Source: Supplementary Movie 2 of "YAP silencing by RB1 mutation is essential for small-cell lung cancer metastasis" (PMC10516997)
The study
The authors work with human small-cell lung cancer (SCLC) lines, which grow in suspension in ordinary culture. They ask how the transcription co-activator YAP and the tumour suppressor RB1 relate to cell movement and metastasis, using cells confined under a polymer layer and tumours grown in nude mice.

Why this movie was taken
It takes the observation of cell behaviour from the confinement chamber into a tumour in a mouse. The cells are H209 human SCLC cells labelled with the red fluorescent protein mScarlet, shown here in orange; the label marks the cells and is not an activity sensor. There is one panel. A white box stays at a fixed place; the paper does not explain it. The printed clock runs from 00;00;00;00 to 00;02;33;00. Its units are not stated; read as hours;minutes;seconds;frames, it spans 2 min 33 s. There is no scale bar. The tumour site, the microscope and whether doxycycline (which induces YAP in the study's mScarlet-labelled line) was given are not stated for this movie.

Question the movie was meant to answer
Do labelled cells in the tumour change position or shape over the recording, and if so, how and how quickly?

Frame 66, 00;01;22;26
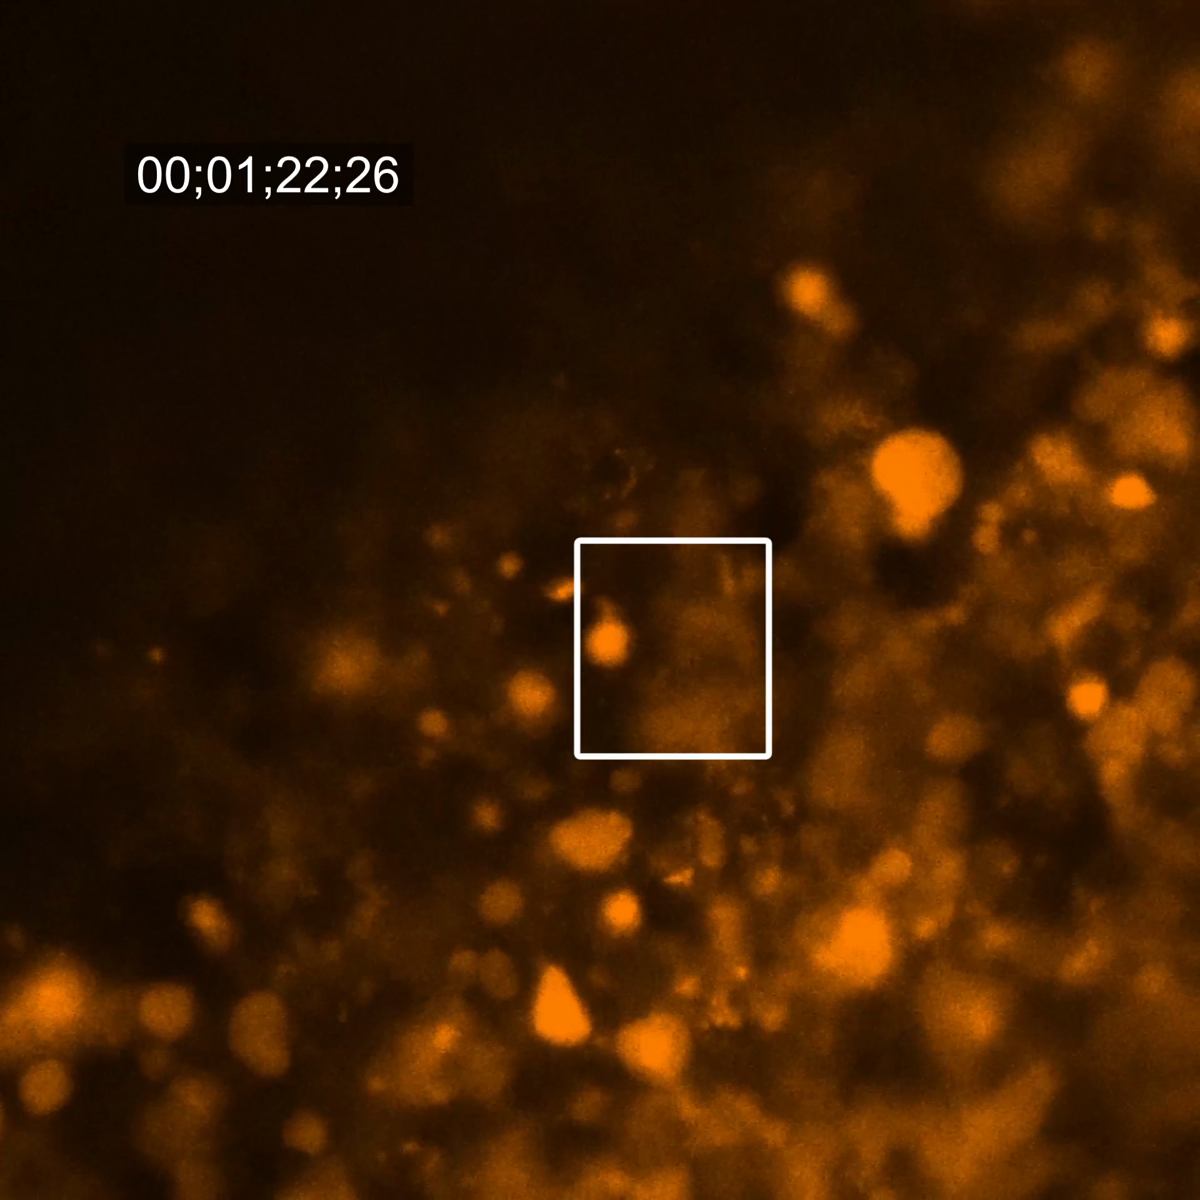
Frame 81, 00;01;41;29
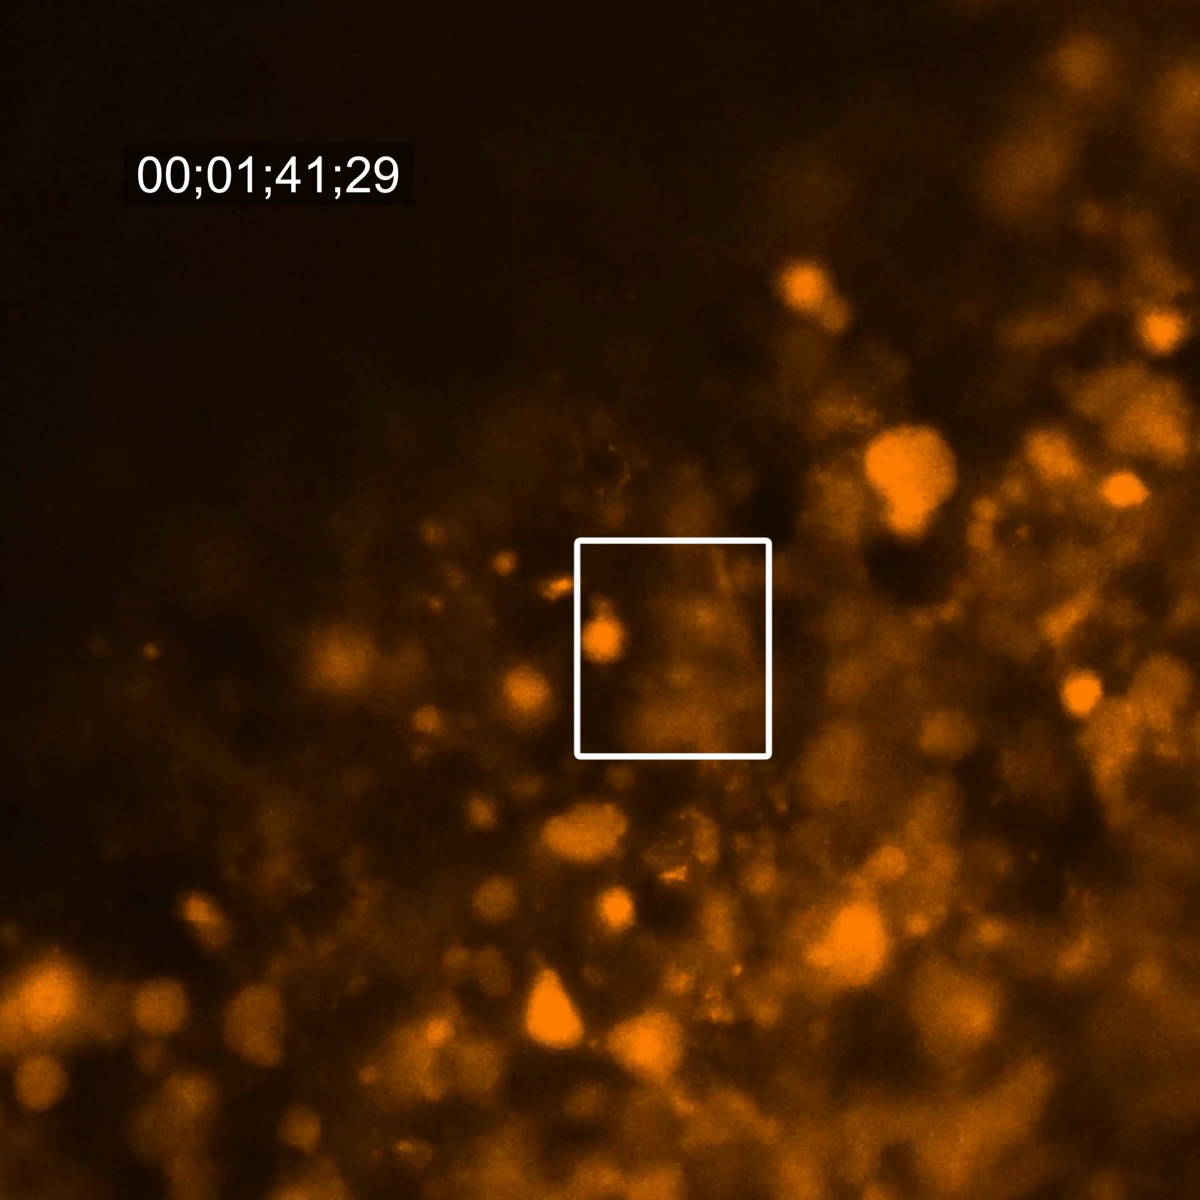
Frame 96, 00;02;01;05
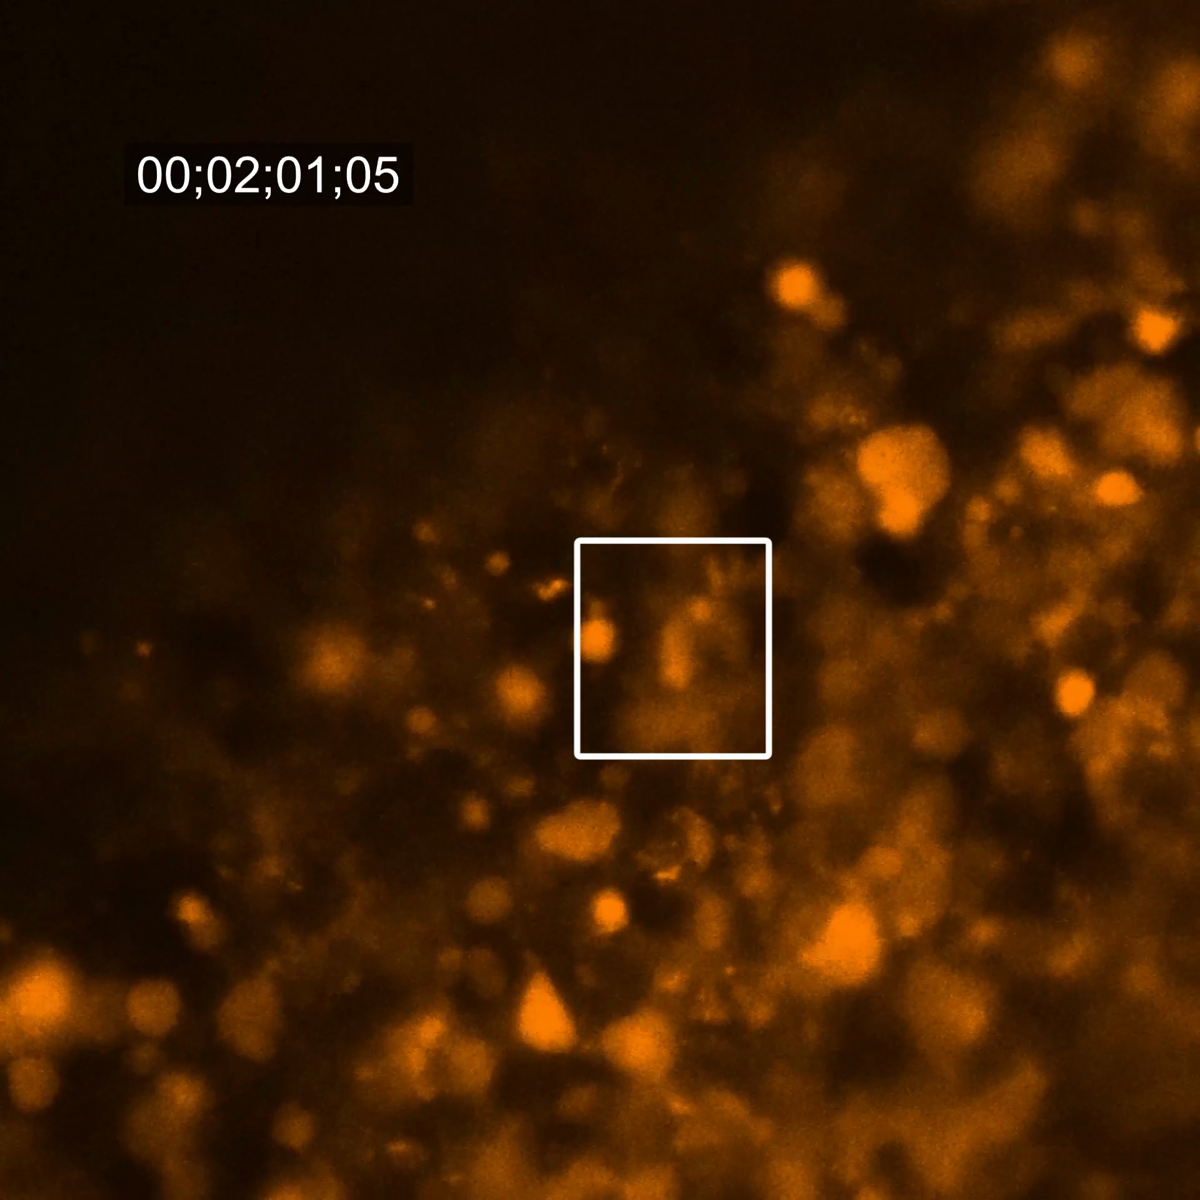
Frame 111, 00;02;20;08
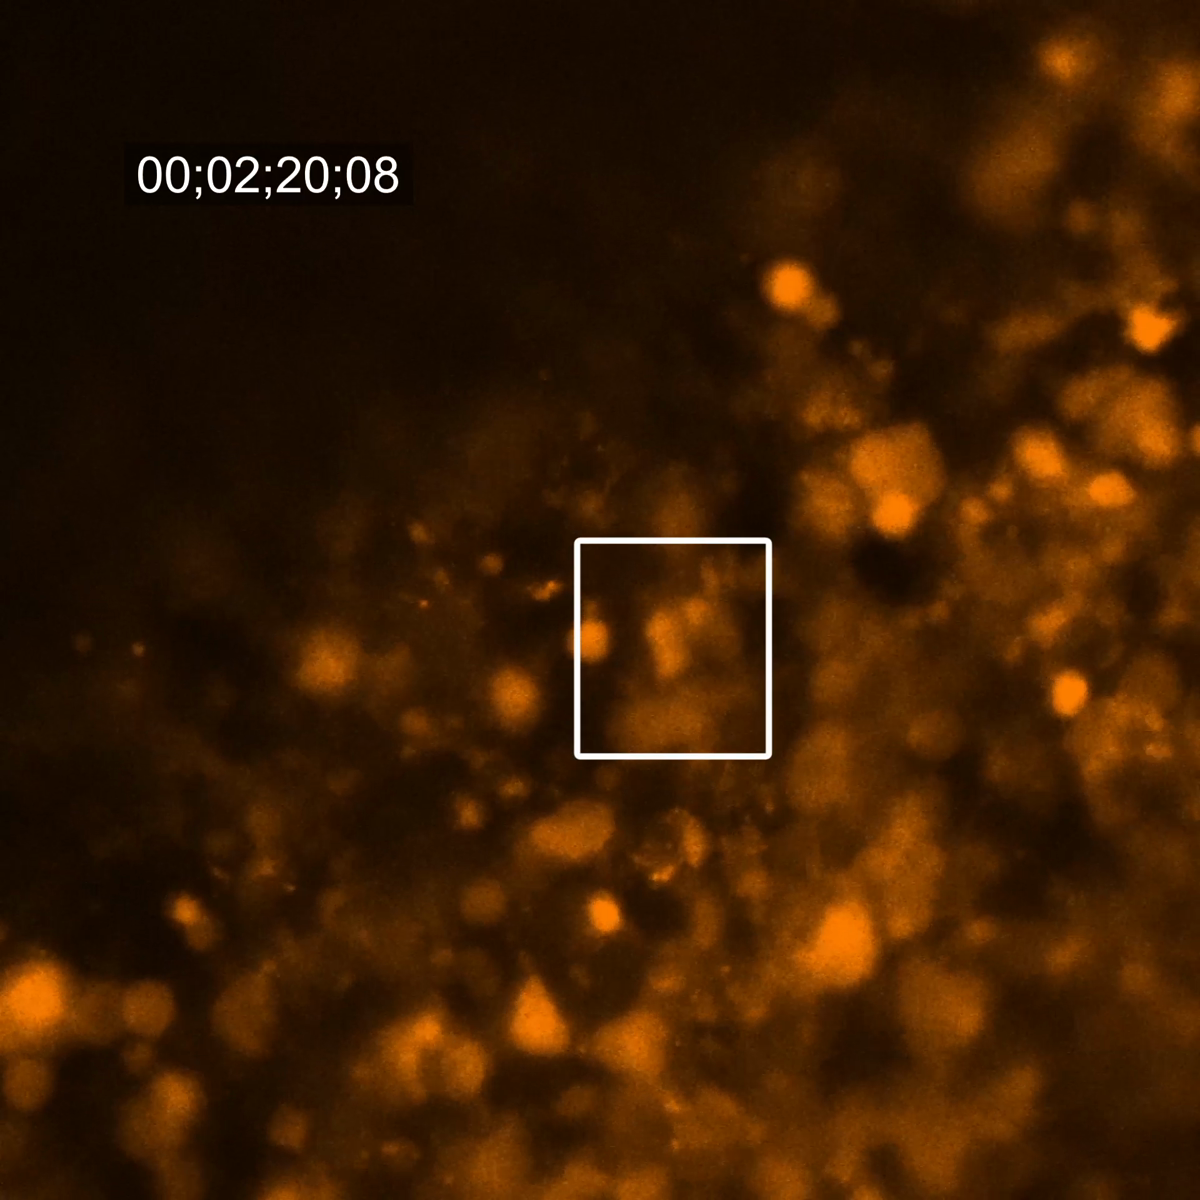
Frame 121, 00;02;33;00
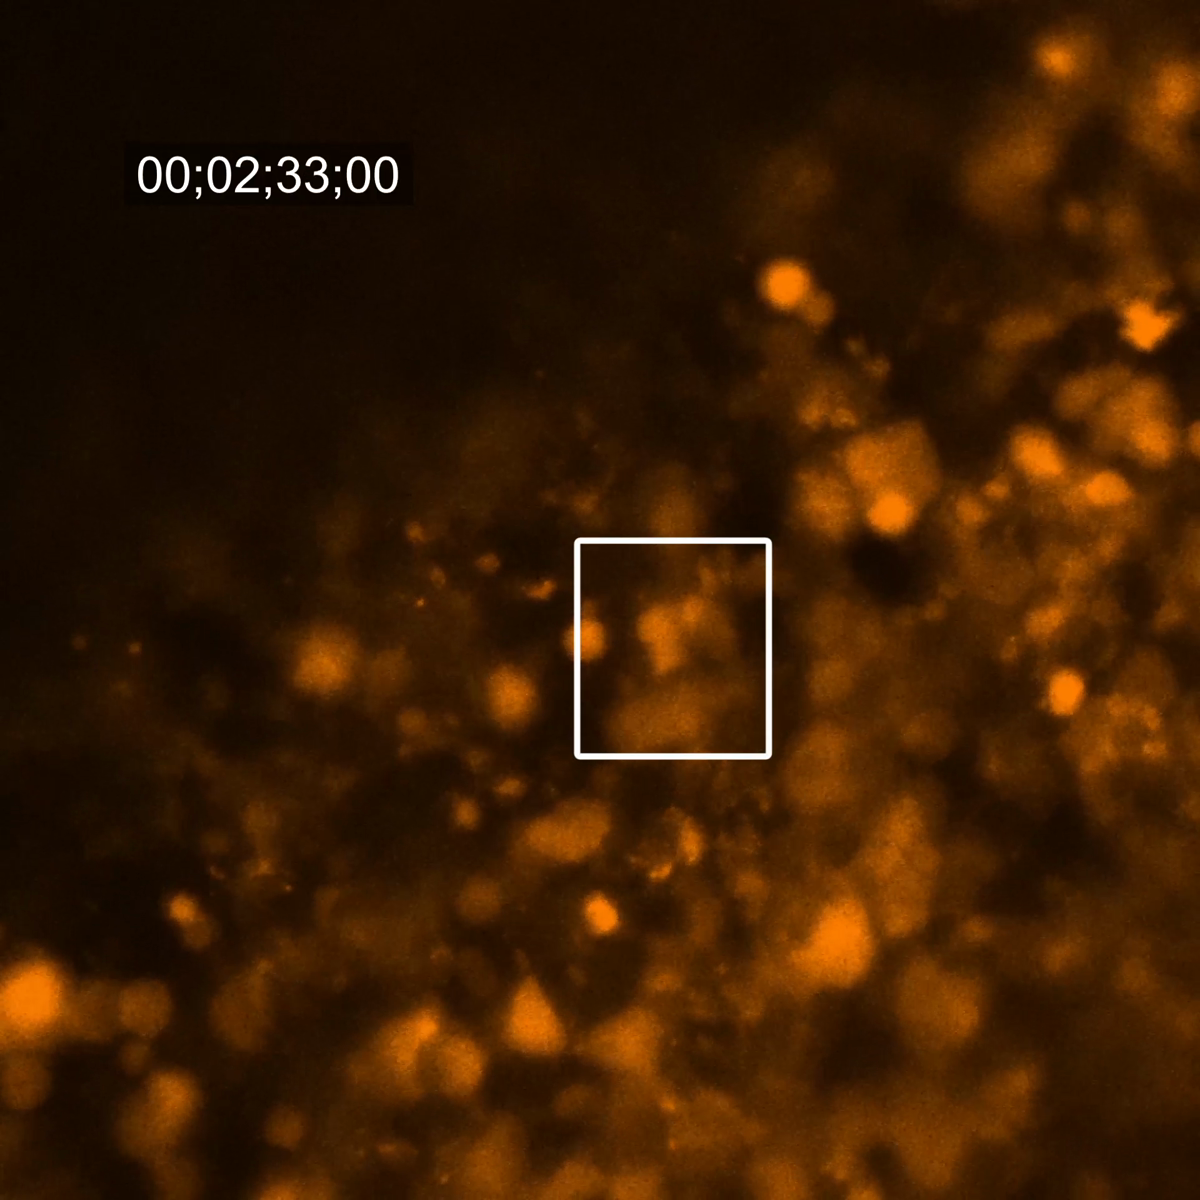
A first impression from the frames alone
The boxed mover and its small neighbour may be parts of one deeper cell that join as they rise into view. Seen: two faint bodies appear within the same few seconds. The lower one brightens, lengthens toward the upper one, broadens at that end and finishes almost continuous with it, giving a hooked outline. A broad dim body lies just below throughout. Established: an mScarlet-filled cell with a bleb or narrow neck looks like separate bodies in a single optical section. Inference: instead of one cell crawling, the pair could be two lobes of one cell, or protrusions from the blurred body pushing toward the imaged plane. Simultaneous appearance favours a shared origin, though a common focus shift would also produce it.

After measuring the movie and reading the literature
Two bodies appear together; one cell remains unproven
In one event in one movie, two bodies brighten at almost the same instant inside the boxed part of a mouse tumour, which suggests a shared local cause, but the light between them never exceeds what blur would explain, so they cannot be called one cell.

What cannot be tested comes first. Whether the two bodies are one cell needs a z-stack, bleaching or a second colour, and the movie has none. The one bridge test possible here went against a visible join: at 0 of 5 time points does the gap hold more light than two separate blurred bodies would give. A bridge above or below the plane stays possible.

The emergence itself is real, in this one event, and sharper than the first reader described. After twenty flat frames the lower body brightens from 76 to 125 in one frame; the upper body, about 65 px away, steps from 116 to 143 in the same frame. A streak nearer the upper site comes one frame earlier. The only other detection at that frame is a weaker one at a spot that fluctuates all along, and neighbours keep their sharpness. This argues against a focus shift of the whole field. Only 3 other sustained sudden onsets were found in about 57 frames, so chance pairing is unlikely, but this is judged after the fact on one pair.

The lower body then deforms like a living cell or lobe. Its upper edge advances about 4.4 px per frame while the upper spot stays almost still, and its lower edge later withdraws. There is no scale bar, so I give no speed in micrometres. The gap fills from 0.32 to 0.76 of the upper peak, but a seam remains. The upper body also has a second rise before contact, so the two time courses differ.

The blurred body beneath is not shown to be the source. It dips by at most 2.7 units and then brightens. The light between it and the lower body rises at first, then falls as the lower body leaves.

My inference is one local event that brought both into view (about 75%). One cell with two lobes (about 35%) or two neighbours (about 45%) is undecided, and the mechanism is untested. The one-cell reading is ordinary in kind: confined H209 cells show lobes and a waist, as do leader-bleb melanoma cells. The other tumour movie shows no paired onset; its boxed body emerges gradually in one piece.

The source paper cites the movie only as fast amoeboid-like migration and, in what I read, does not mention the second body. What remains is a caution for this one boxed cell: a sudden entry into the plane comes before any crawling, so its in-plane travel is not a clean measure of migration.

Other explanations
1. Two cells, one moving up to a neighbour, perhaps both displaced by one event. For: overlap explains the gap at 5 of 5 time points; upper spot nearly stationary. Against: same-frame onset. About 45%. 
2. Whole-field focus change. For: slow brightness changes across the field later (third map). Against: no comparable step elsewhere at frame 81; flat for 20 frames before. About 5%. A local axial jerk of tissue is not excluded and belongs to the best explanation. 
3. Labelled cell or fragment carried by fluid or a vessel. For: streak, then two spots within two frames. Against: the lower body grows around a fixed centre. No vessel label, untested. About 10%. 
4. Compression or editing. For: whole-image jumps at frames 51 and 101 look like codec refreshes (inference). Against: frame 81 is not one; the region was not frozen before (differences 2-3). About 5% as full explanation; exact abruptness could be affected.

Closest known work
Nearest: PMC4522647 (opened, passages): confined melanoma cells make a large leader bleb separated from the cell body by a narrow neck; it cites earlier intravital evidence of blebbing tumour cells. Same: one cell can look like two bodies. Differs: in vitro, neck seen directly. Left as new: only a possible tumour example with near-simultaneous entry of two bodies, without proof that they connect. 
PMC10516997 (source, opened): same cells, lobed under confinement; calls the tumour movie amoeboid migration; no second body. 
PMC4328143 (opened, passages): pear-shaped stable-bleb cells in zebrafish, including in the embryo. 
PMC9337749, PMC3989058 (opened, passages): bleb reviews. 
PMC8253594, PMC9053814 (not opened, abstracts): leader-bleb migration.

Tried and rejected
Whole-field focus step (not supported). Apparent join as proof of a bridge (overlap predicts as much or more at 5 of 5 time points). Transfer of light from the blurred body (dip of at most 2.7 units, then a rise). First step detector masked the upper body because the box position was wrong; corrected in checks. Movie 3 detector unusable because of box lines. Later searches gave no closer paper among results shown.

